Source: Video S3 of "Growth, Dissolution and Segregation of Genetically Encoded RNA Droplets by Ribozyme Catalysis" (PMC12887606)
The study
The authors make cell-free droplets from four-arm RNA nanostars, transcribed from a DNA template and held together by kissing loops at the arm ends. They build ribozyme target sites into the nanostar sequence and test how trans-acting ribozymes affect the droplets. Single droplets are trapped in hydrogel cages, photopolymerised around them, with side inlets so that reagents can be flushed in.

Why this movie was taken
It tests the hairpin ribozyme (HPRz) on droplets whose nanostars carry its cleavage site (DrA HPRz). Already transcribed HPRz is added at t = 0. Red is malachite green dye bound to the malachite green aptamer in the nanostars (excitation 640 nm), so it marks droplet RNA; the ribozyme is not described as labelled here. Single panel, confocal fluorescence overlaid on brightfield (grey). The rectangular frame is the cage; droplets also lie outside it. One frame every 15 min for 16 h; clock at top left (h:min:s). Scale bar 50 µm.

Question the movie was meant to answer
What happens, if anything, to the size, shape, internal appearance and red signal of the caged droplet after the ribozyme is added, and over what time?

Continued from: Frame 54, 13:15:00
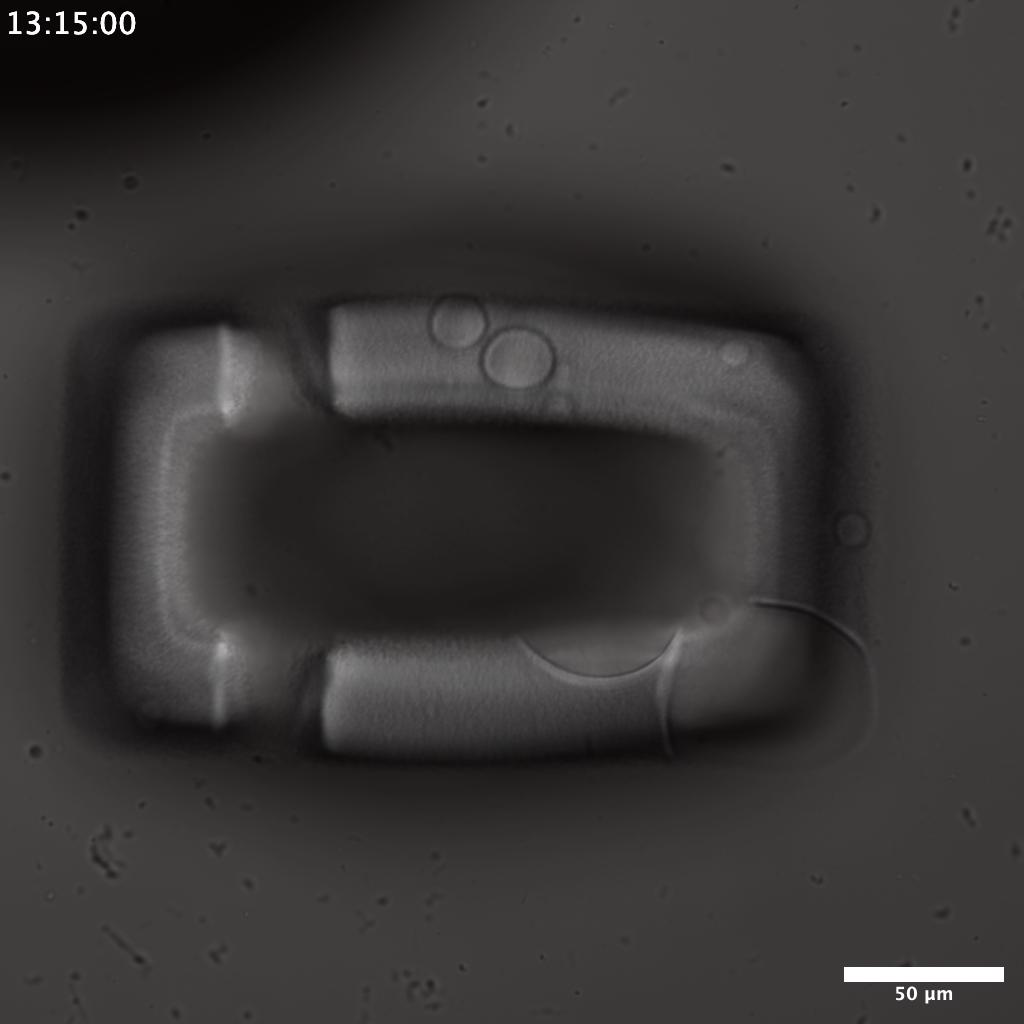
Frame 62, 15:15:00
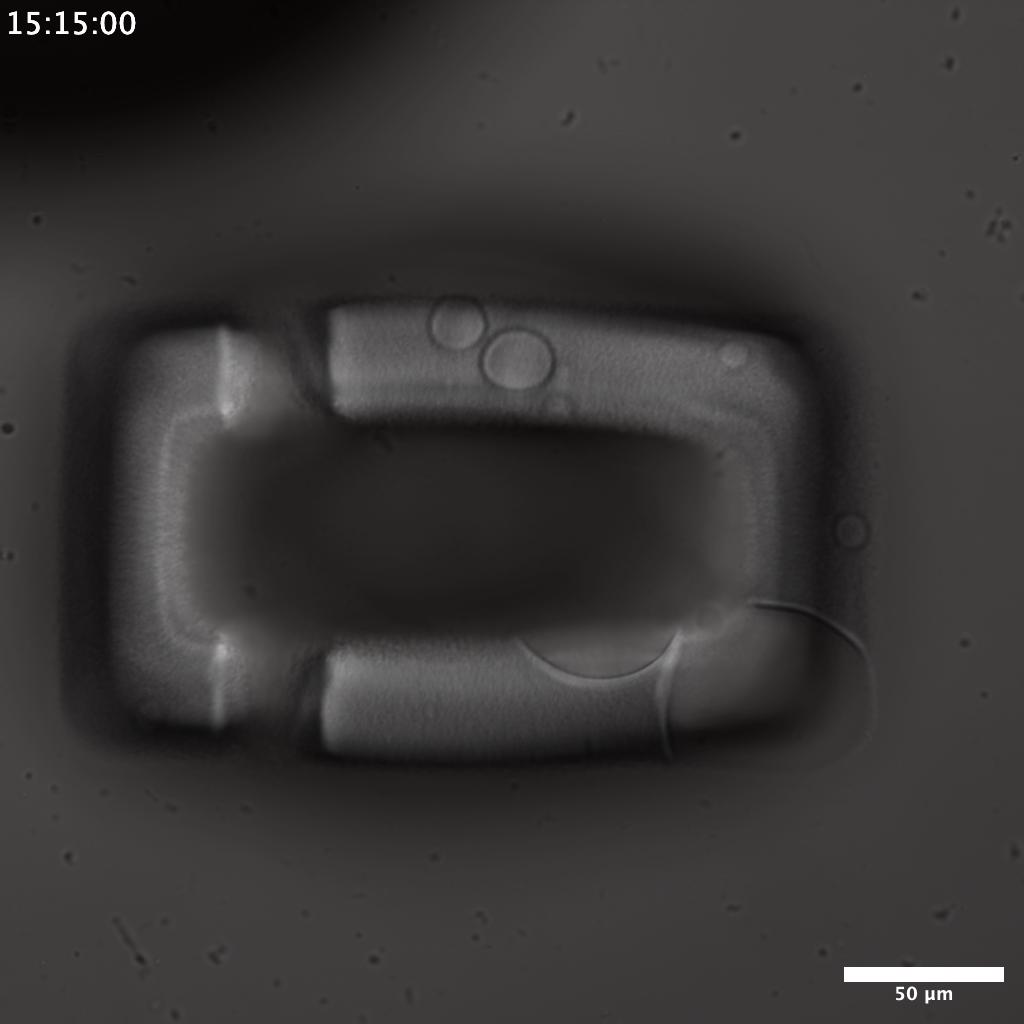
The remnant of the nanostar phase loses its last trace of aptamer signal but does not disappear. The faint signal is gone by about 14:30, while in transmitted light a weak, round rim remains in every frame and shrinks only slightly, from about 8.4 to 7 µm. The body wanders by several micrometres along the cage wall, so it is an object in the liquid and not a mark in the hydrogel.

Its material is uncertain. Some condensed RNA may survive with too few working aptamers, too little dye, or too much bleaching to be detected. It may also be a residue that the ribozyme cannot cut: RNA nanostar droplets have been shown to enclose their DNA template (PMC13680278), for example. Most of the original network has nevertheless gone, probably because too few nanostars kept enough intact arms for kissing loops to hold a phase, so that fragments dispersed through the open inlets. They need not be degraded further, since cut pieces can simply stay in solution.

No bright condensed RNA reappears elsewhere in the cage, so any rejoining of cut ends by the ribozyme has not rebuilt a visible phase.

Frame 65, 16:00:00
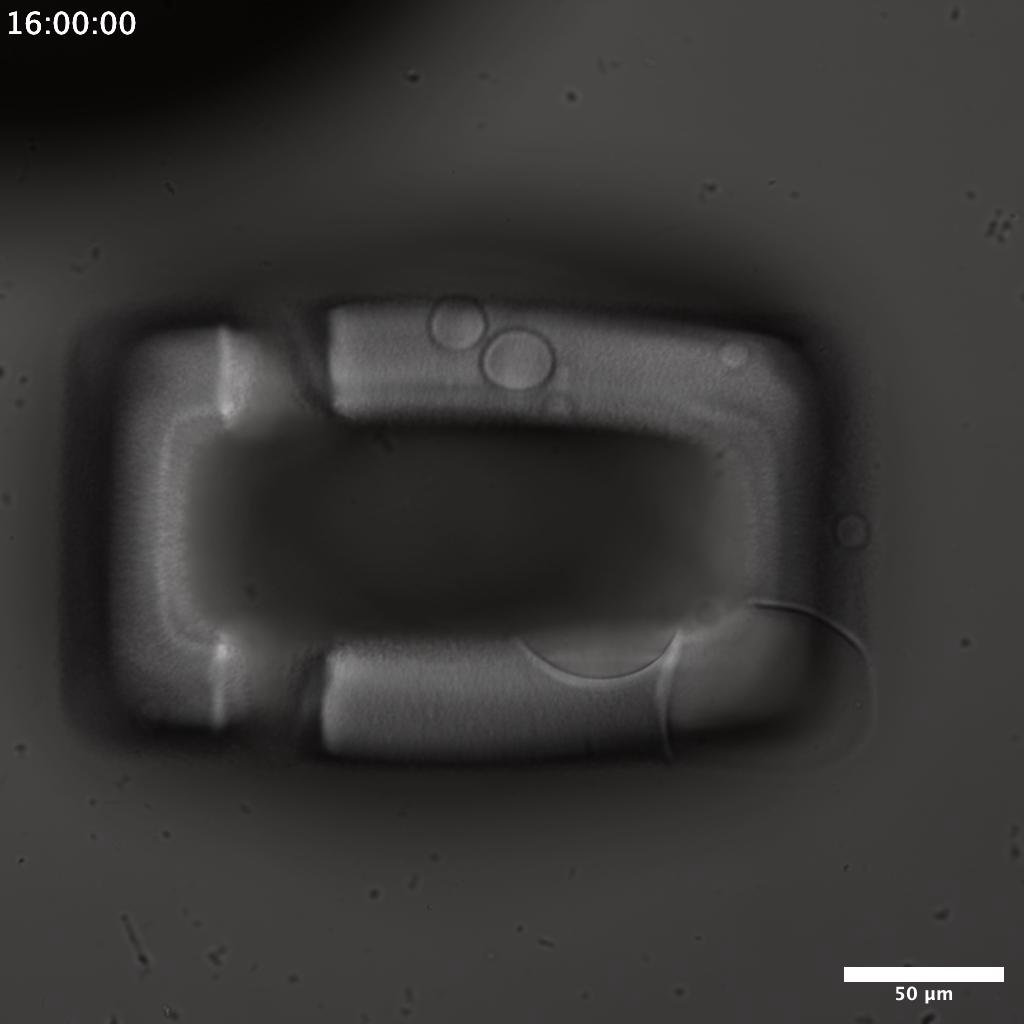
The system is close to an end state: over the last 45 minutes no bright nanostar phase re-forms, and the small remnant by the cage wall persists. It shows no aptamer signal but keeps a faint round rim about 7 µm across, unchanged within error. Whatever other RNA remains is probably dispersed as cut fragments with too few linked arms for kissing loops to rebuild a network, and much has likely left through the inlets. If the ribozyme rejoins some ends, the repaired stars stay too few or too dilute to condense visibly.

Round outlines in and around the cage wall persist in place without aptamer signal, so they are probably spaces moulded in the hydrogel around droplets, not surviving RNA liquid.

Over the whole movie, internal cavities opened by 45 minutes and fused into one by about 4 hours; the shell then thinned, collapsed abruptly soon after 12:00 and left a remnant without detectable signal. That sequence fits cleavage throughout the droplet with fragments escaping. In this study's ribozyme-free movie, a smaller caged droplet of the same nanostar shrinks only from 30 to about 26 µm in 22 hours and stays free of cavities, which supports a ribozyme effect. An inactive-ribozyme control would be needed to tie it to cutting.

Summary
The droplet is a liquid network of four-arm RNA nanostars joined by reversible kissing loops. Hairpin ribozyme probably cuts arms from the stars, lowering their valence until too few contacts remain to hold a dense phase. The network tolerates early losses: at 15 minutes the caged droplet is intact, and only slight shrinkage shows by 30 minutes. By 45 minutes RNA-poor cavities open in the interior, probably where trapped fragments accumulate and separate as dilute liquid. These coarsen, and a fusion is caught under way at 03:15, leaving one cavity about 23–24 µm wide inside a 36 µm droplet by 04:30. The surviving network flows and keeps its surfaces round. The shell thins steadily from outside, losing about a tenth of its dense phase every 15 minutes around 04:30–05:30. From about 06:15 the pool contracts too, and shell and pool shrink smoothly to about 22 µm at 09:15 and 19 µm at 11:15, when the aptamer signal has nearly vanished. Between 12:00 and 12:15 the shell collapses from 17 to 10 µm, probably by rupture. A faint round remnant loses its last aptamer signal by about 14:30 but is still there, about 7 µm across, at 16:00.

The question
After ribozyme addition the caged droplet shrinks from about 59 µm to a barely visible remnant of about 7 µm in 16 hours, while its outline stays round. Its interior goes from uniform (00:00) to several cavities (00:45–01:15), a hollow shell (04:30), a faint thin ring (09:15) and, after the abrupt collapse, a small body (12:15 on). The dense-phase aptamer signal falls steadily from the first interval, to about half by 02:30 and about a third by 05:15, then fades almost completely by 11:15. The sequence and timing are answered clearly. The cause is answered partly. A smaller caged droplet of the same nanostar filmed without ribozyme shrinks only from 30 to about 26 µm in 22 hours and forms no cavities. In the study's in situ movie, where transcription of the ribozyme comes with new droplet material, a droplet first grows and then goes through cavities, fusion, hollow shell and faint remnant. Both support the ribozyme as the cause, but an inactive ribozyme was not shown. Bleaching and dye loss may add to the dimming, because the ribozyme-free movie is displayed too near its ceiling to exclude them.

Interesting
1. Cavities open in the interior, leaving a cavity-free rind (01:15). Fragments may escape near the surface but build up deeper in. The pattern is clear; the cause is moderately likely, since DNA nanostar droplets cut by internal restriction enzymes also form vacuoles, mainly the larger ones (PMC10275875). The study's hammerhead ribozyme movie differs: that droplet spreads and fades within about 20 minutes without obvious cavities, perhaps because cutting outpaces local separation. Test with droplets of several sizes, ribozyme doses, and separately labelled ribozyme and nanostar arms.

2. The cavity stays near 23–24 µm from 03:45 to about 06:15 while the shell thins, contracts slowly, then collapses within one interval after 12:00. Trapped fragments may hold water osmotically until the wall leaks and finally opens. The size trend and the sudden step are fairly sure, the mechanism a guess. Test with faster imaging around the collapse, z-stacks, and tracers or osmolytes of different sizes.

3. A round remnant outlasts the aptamer signal. It may be RNA without working aptamer or dye, or enclosed template DNA or other uncut residue. Its persistence is fairly sure, its identity unknown. Test with a covalent RNA label, a DNA stain, and DNase or RNase added at the end.

4. Two round bodies in the hydrogel wall lose their weak aptamer signal by about 02:00, yet their outlines persist to 16:00. RNA may dissolve and leave moulded spaces, implying that ribozyme and fragments cross the gel. Confidence is low, because bleaching or dye loss could dim them. Test with labelled ribozyme and covalently labelled nanostars.

